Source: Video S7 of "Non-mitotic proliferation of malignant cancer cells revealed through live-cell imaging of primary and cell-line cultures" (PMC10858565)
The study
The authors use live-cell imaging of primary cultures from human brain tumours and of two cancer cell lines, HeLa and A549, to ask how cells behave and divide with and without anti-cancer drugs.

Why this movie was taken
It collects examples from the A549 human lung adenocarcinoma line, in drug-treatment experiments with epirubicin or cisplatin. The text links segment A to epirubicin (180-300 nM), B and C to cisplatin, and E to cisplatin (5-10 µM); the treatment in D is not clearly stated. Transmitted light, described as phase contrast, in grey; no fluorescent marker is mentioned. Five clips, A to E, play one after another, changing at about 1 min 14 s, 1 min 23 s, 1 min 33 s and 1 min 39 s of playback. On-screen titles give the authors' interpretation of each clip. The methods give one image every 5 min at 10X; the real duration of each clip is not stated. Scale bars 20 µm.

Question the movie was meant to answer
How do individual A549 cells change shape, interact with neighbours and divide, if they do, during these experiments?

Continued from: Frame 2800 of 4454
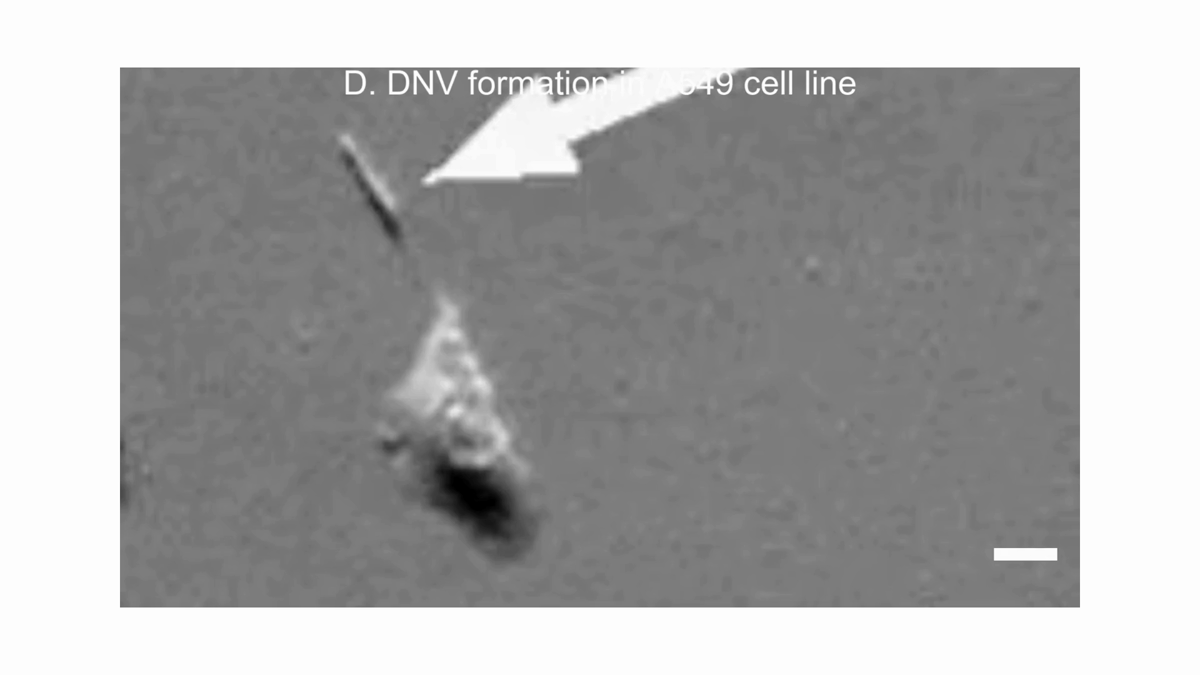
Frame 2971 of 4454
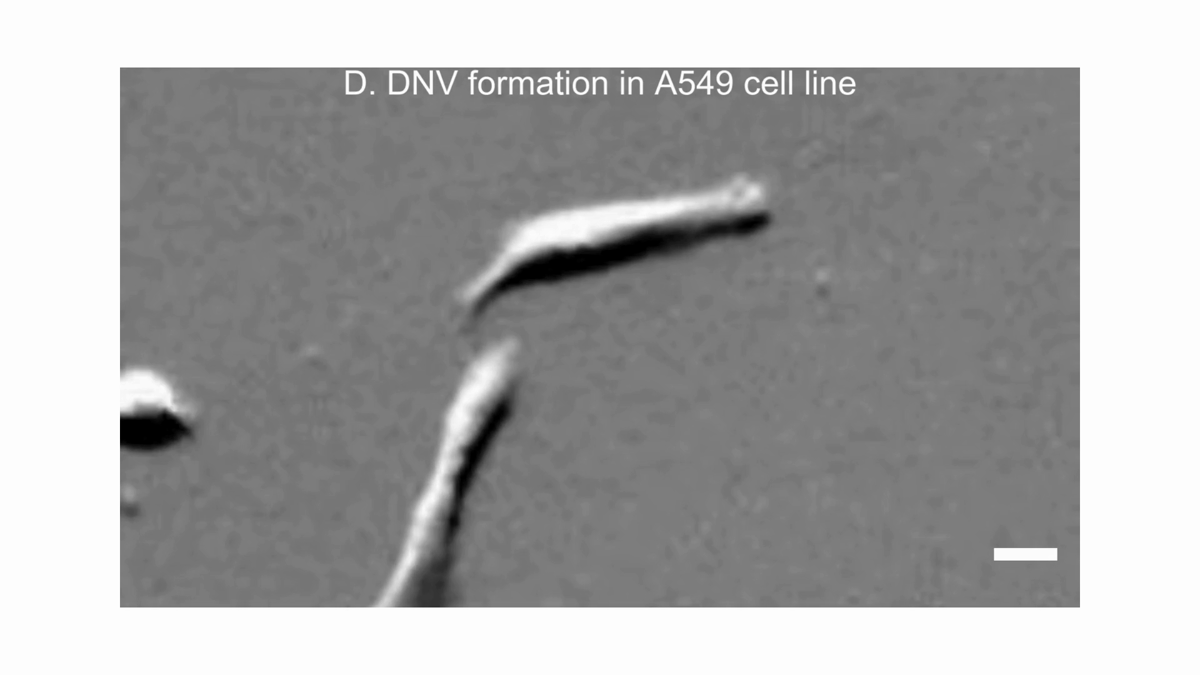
The tapered A549 cell rounds up and divides, giving two daughters that spread and crawl apart. Its lumpy body gathers into a smooth, refractile sphere about 30 µm across, then becomes two compact bodies roughly in line with its former long axis. This strongly fits mitosis and cytokinesis, although chromosomes and furrow are not resolved. Retraction fibres help orient the spindle in other cells (PMC7614879) and may have done so here.

The rod shortens slightly and thickens at its near end while the cell rounds, then vanishes just as a third, round body about 12 µm wide appears on the daughter pole that faced it. The authors' arrows mark the rod and then this body. It is soon no longer separate, and the daughter's outline is smooth. Probably the rod was a stretched process still tied to the cell, pulled back and absorbed by one daughter; a polar bleb appearing by coincidence is also possible. So three bodies are visible only briefly and two persist, which does not show division into three, and any DNA in the small body is unresolved.

Both daughters soon elongate, probably by actin polymerisation. Each pushes out a ruffled margin at the end facing away from its sister, and the fully visible one reaches about 100 µm. Their near ends stay about 15 µm apart, with no visible bridge. If this cell was treated, division was not blocked.

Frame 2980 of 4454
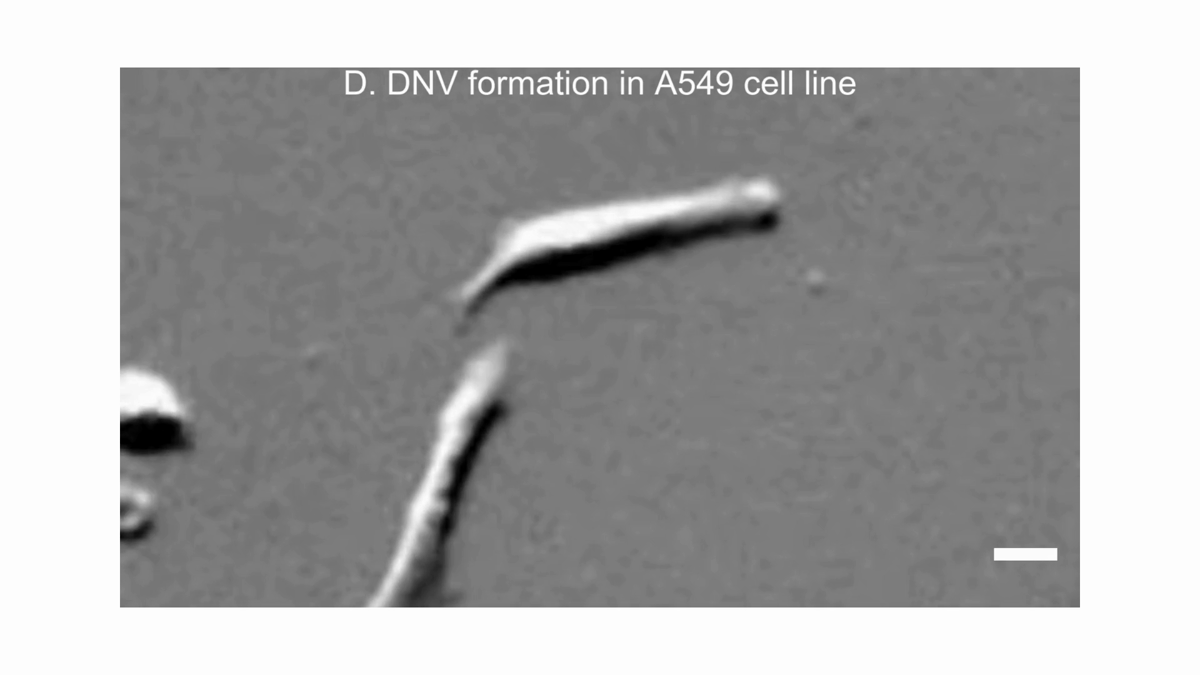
The two A549 daughters are still moving apart as separate, polarised cells. The fully visible one advances its far end by about 4 µm, and its ruffled margin gathers into a blunter, thicker tip. Its thin rear stays almost where it was, so the cell lengthens slightly, as expected if actin-driven advance at the front outpaces adhesion release behind. Its sister narrows at the end facing it, probably by cortical contraction, and its flank stays lumpy, which could be folds or small blebs. The gap stays near 20 µm with no visible bridge, consistent with completed abscission.

Beside the cell at the edge of view, a ring-like body at least 10 µm wide quickly comes into view where only a faint trace lay before. It could be a bleb, a released vesicle, or part of a cell moving in from outside. The neighbouring cell loses its small point but stays compact, and no pinching off is visible, so shedding is unproven.

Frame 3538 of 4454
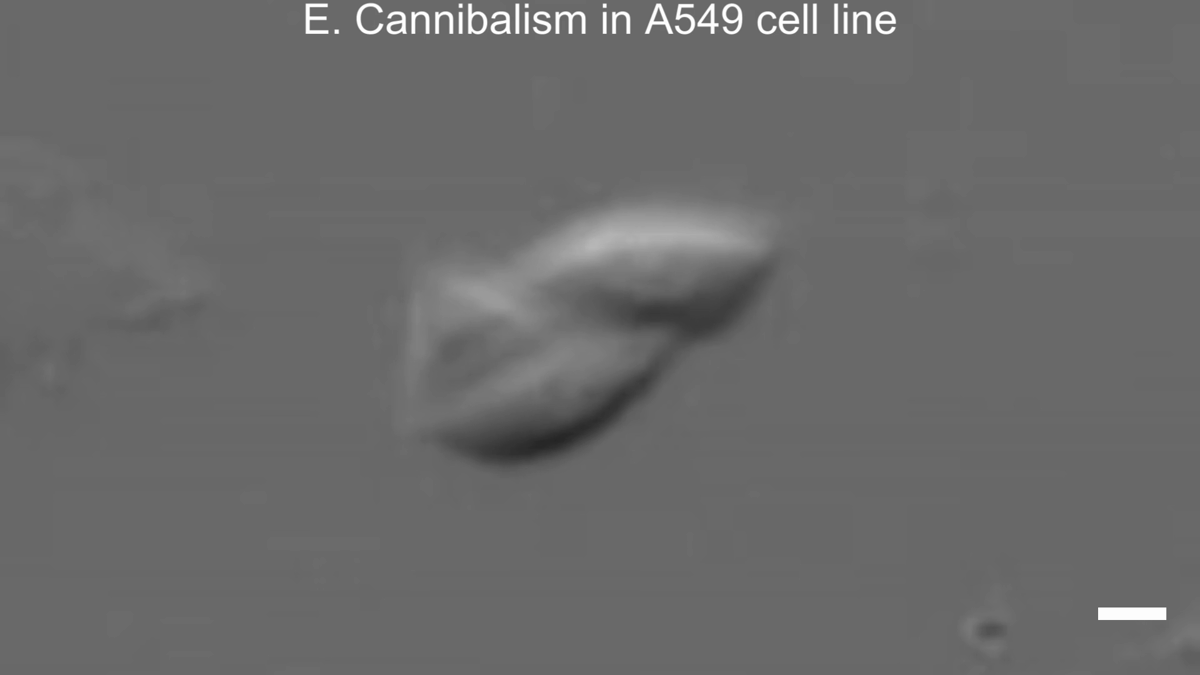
In the final clip, linked to cisplatin, two A549 cells touch, part completely, meet again and end broadly overlapping, but neither has engulfed the other. At first one cell spreads a thin lamella along the margin of a flat, domed neighbour. It then draws back into a teardrop with its tip at the neighbour's corner, lets go, and gathers into a compact body about 30 µm away. Soon it ruffles back toward the neighbour, rounds beside that corner while keeping a faint lamella, and stretches into a spindle that holds on. These reversals fit actomyosin contraction, respreading and adhesion turnover rather than death, and they show that the early contact could be released.

The flat cell also contracts and respreads. It briefly shows a ring about 12 µm wide, possibly a vacuole, but this appears while the two cells are apart, so it cannot hold the neighbour. Later this cell resolves into two lobes, one angular and one rounded. Division, folding or a previously hidden cell could explain this; no mitotic sphere is seen. The spindle cell then slides alongside, and the rounded lobe elongates beneath it. Outlines remain distinct, so crawling over one another currently fits better than cannibalism.

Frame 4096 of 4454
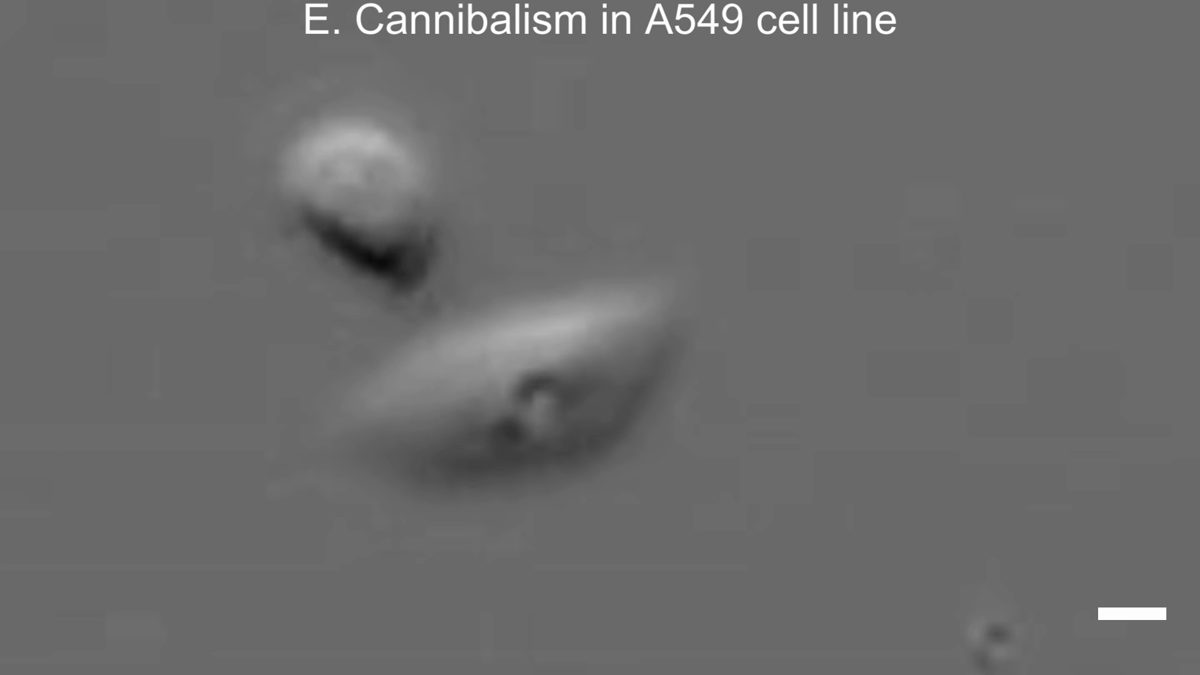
The A549 cluster is resolving into one departing cell and one smooth body, which leaves two bodies, the same number that began the clip. First the angular lobe rounds into an oval about 35 µm long, wedged between the spindle and the other lobe, with ring-like markings inside. This is the moment that most resembles one cell held within another. But the oval then flattens into a band as the spindle slides over it, so a vacuole around an intact cell is not supported.

A thick body next slides off the far side of the cluster and rounds to about 40 µm. It is probably the spindle cell, whose upper edge can be followed across the flat cell, although a strip left at its former tip makes the hand-over uncertain. The boundary between the two lobes left behind then disappears, and they become one lens-shaped body that spreads to about 100 µm. The simplest reading is that the flat cell's two lobes have rejoined, by unfolding or by reversal of an unfinished division. Fusion or uptake would require a third cell that was hidden at the start.

A ring about 15 µm wide with a small knob appears in the merged body only at the end. It could be a vacuole, perhaps holding degraded remains, or debris on top, but it is too small for a recently swallowed intact cell. The departed cell does not divide; it rounds and repeatedly extends a blunt point toward its former neighbour, suggesting renewed protrusion rather than death.

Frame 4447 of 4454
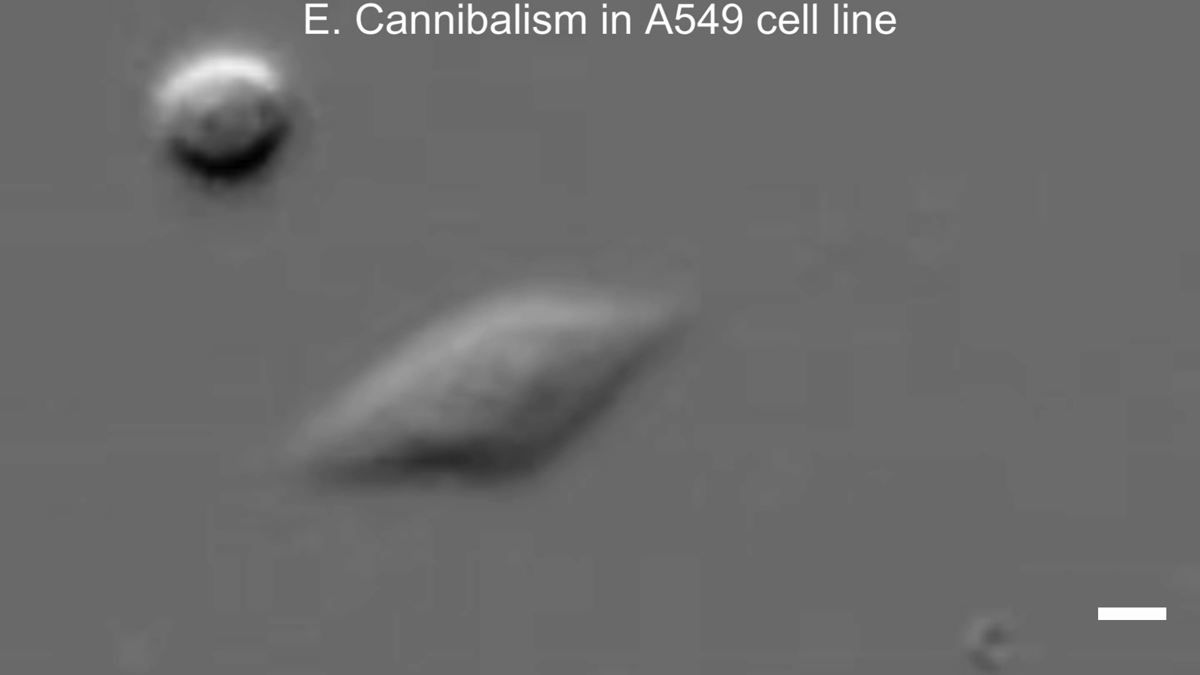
The merged A549 body holds together as one flattened, polarised cell, and no engulfed cell can be seen inside it. It sharpens from a lens into a two-pointed form about 125 µm long, probably as actomyosin tension draws its edges between adhesions at both ends. No boundary reappears and no second cell emerges, which fits one cell whose two lobes have rejoined; fusion, uptake or reversal of an unfinished division cannot be excluded without nuclear labels. The ring fades early and does not return. It was probably debris or a short-lived vacuole. In entosis of attached MCF7 cells, by contrast, the inner cell's stages in its vacuole were estimated to last hours to more than a day (PMC5624876).

The departing cell is alive and motile. It withdraws its point, rounds, then extends a taper that reaches or nearly touches its former neighbour, pulls back and ends as a sphere more than 50 µm away. This favours reversible contraction and weak adhesion over death. It does not divide, so mitotic entry at the end is untested. "Cannibalism" remains unproven.

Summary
A549 cells balance integrin adhesion and actin-driven protrusion against actomyosin contraction, and shifts in that balance probably explain most shape changes here. Times are playback; real durations are unknown.

In clip A (to about 1:14), a narrow cell probes a flat neighbour, holds its corner, extends a process about 45 µm long along its flank and finally merges with it in outline, its tail still outside. In B (1:14-1:23), an arched cell draws out a thread over 100 µm long and separates into two motile bodies; a small bead rides the thread and is probably left behind, while a neighbour rounds, flattens and rounds again. In C (1:23-1:33), one cell appears to divide by mitotic rounding, and another, continuous at first, is drawn into two pieces without rounding. In D (1:33-1:39), a tapered cell rounds and yields two spreading daughters; a nearby rod vanishes as a third small body appears briefly on one daughter. In E (from 1:39), two cells touch, part, overlap and part again; one shows two lobes that later become one, and the other keeps rounding and re-extending.

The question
The movie answers this partly. It shows clearly that cells reversibly contract and respread, form lasting contacts (frames 559-1675) or releasable ones (2985-3538), and separate, probably by traction (2215-2476 and 2485-2791). Two cells very probably divide by ordinary rounding: one in C (before frame 2791) and one in D (2800-2971). Outlines merge in A (by 2206), but no enclosed cell is visible. In E two bodies enter and two remain (3538-4096, persisting to 4447), so its apparent merger needs no swallowed cell. Cannibalism is therefore unproven in both. In C, one continuous cell becoming two pieces without rounding is visible, but "binary fission" in the sense of two nucleated cells is not, because nuclei cannot be followed. In B, the far piece and probably the bead come free; whether the piece is a shed fragment or a whole cell is unresolved. In D the third body is short-lived, so division into more than two is unproven. Without untreated controls, none of this can be attributed to drugs.

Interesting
1. The separated pieces in B (by 2476) and C (by 2791) remain motile. B's piece rounds to nearly 30 µm, against about 35 µm for its neighbour, so it could be a whole cell; a nucleus-free cytoplast remains possible. I am confident of the separations, not of their cause. Label histone H2B, membrane and midbody, and trace lineage backwards.

2. In D, the rod's loss coincides with a round body about 12 µm wide on the daughter facing it, which then loses its separate outline (2800-2971). A process reabsorbed through a thin tie is my favoured reading, with moderate confidence; a polar bleb is the alternative. Membrane and DNA labels with faster imaging would show whether it carries any chromatin.

3. In E, one cell's two lobes appear and then vanish (by 3538, then 4096). Folding or failed cytokinesis fits the count of two cells better than fusion or uptake, but a hidden third cell would change that. In other work, chemotherapy-treated senescent breast cancer cells do engulf neighbours (PMC9632905), so the question is worth testing. Mix cells carrying two cytoplasmic colours, label nuclei and use confocal imaging; blocking ROCK should reduce entosis but could also disturb cytokinesis.

4. Cells in B and E round and reshape repeatedly without dividing (2215-2485 and 4096-4447). Weak adhesion with high cortical tension is likely; I am fairly sure E's cell is not dead. Rounding alone could therefore be miscounted as mitosis or death. Combine a cell-cycle reporter with a caspase dye, and test adhesion using different fibronectin densities.

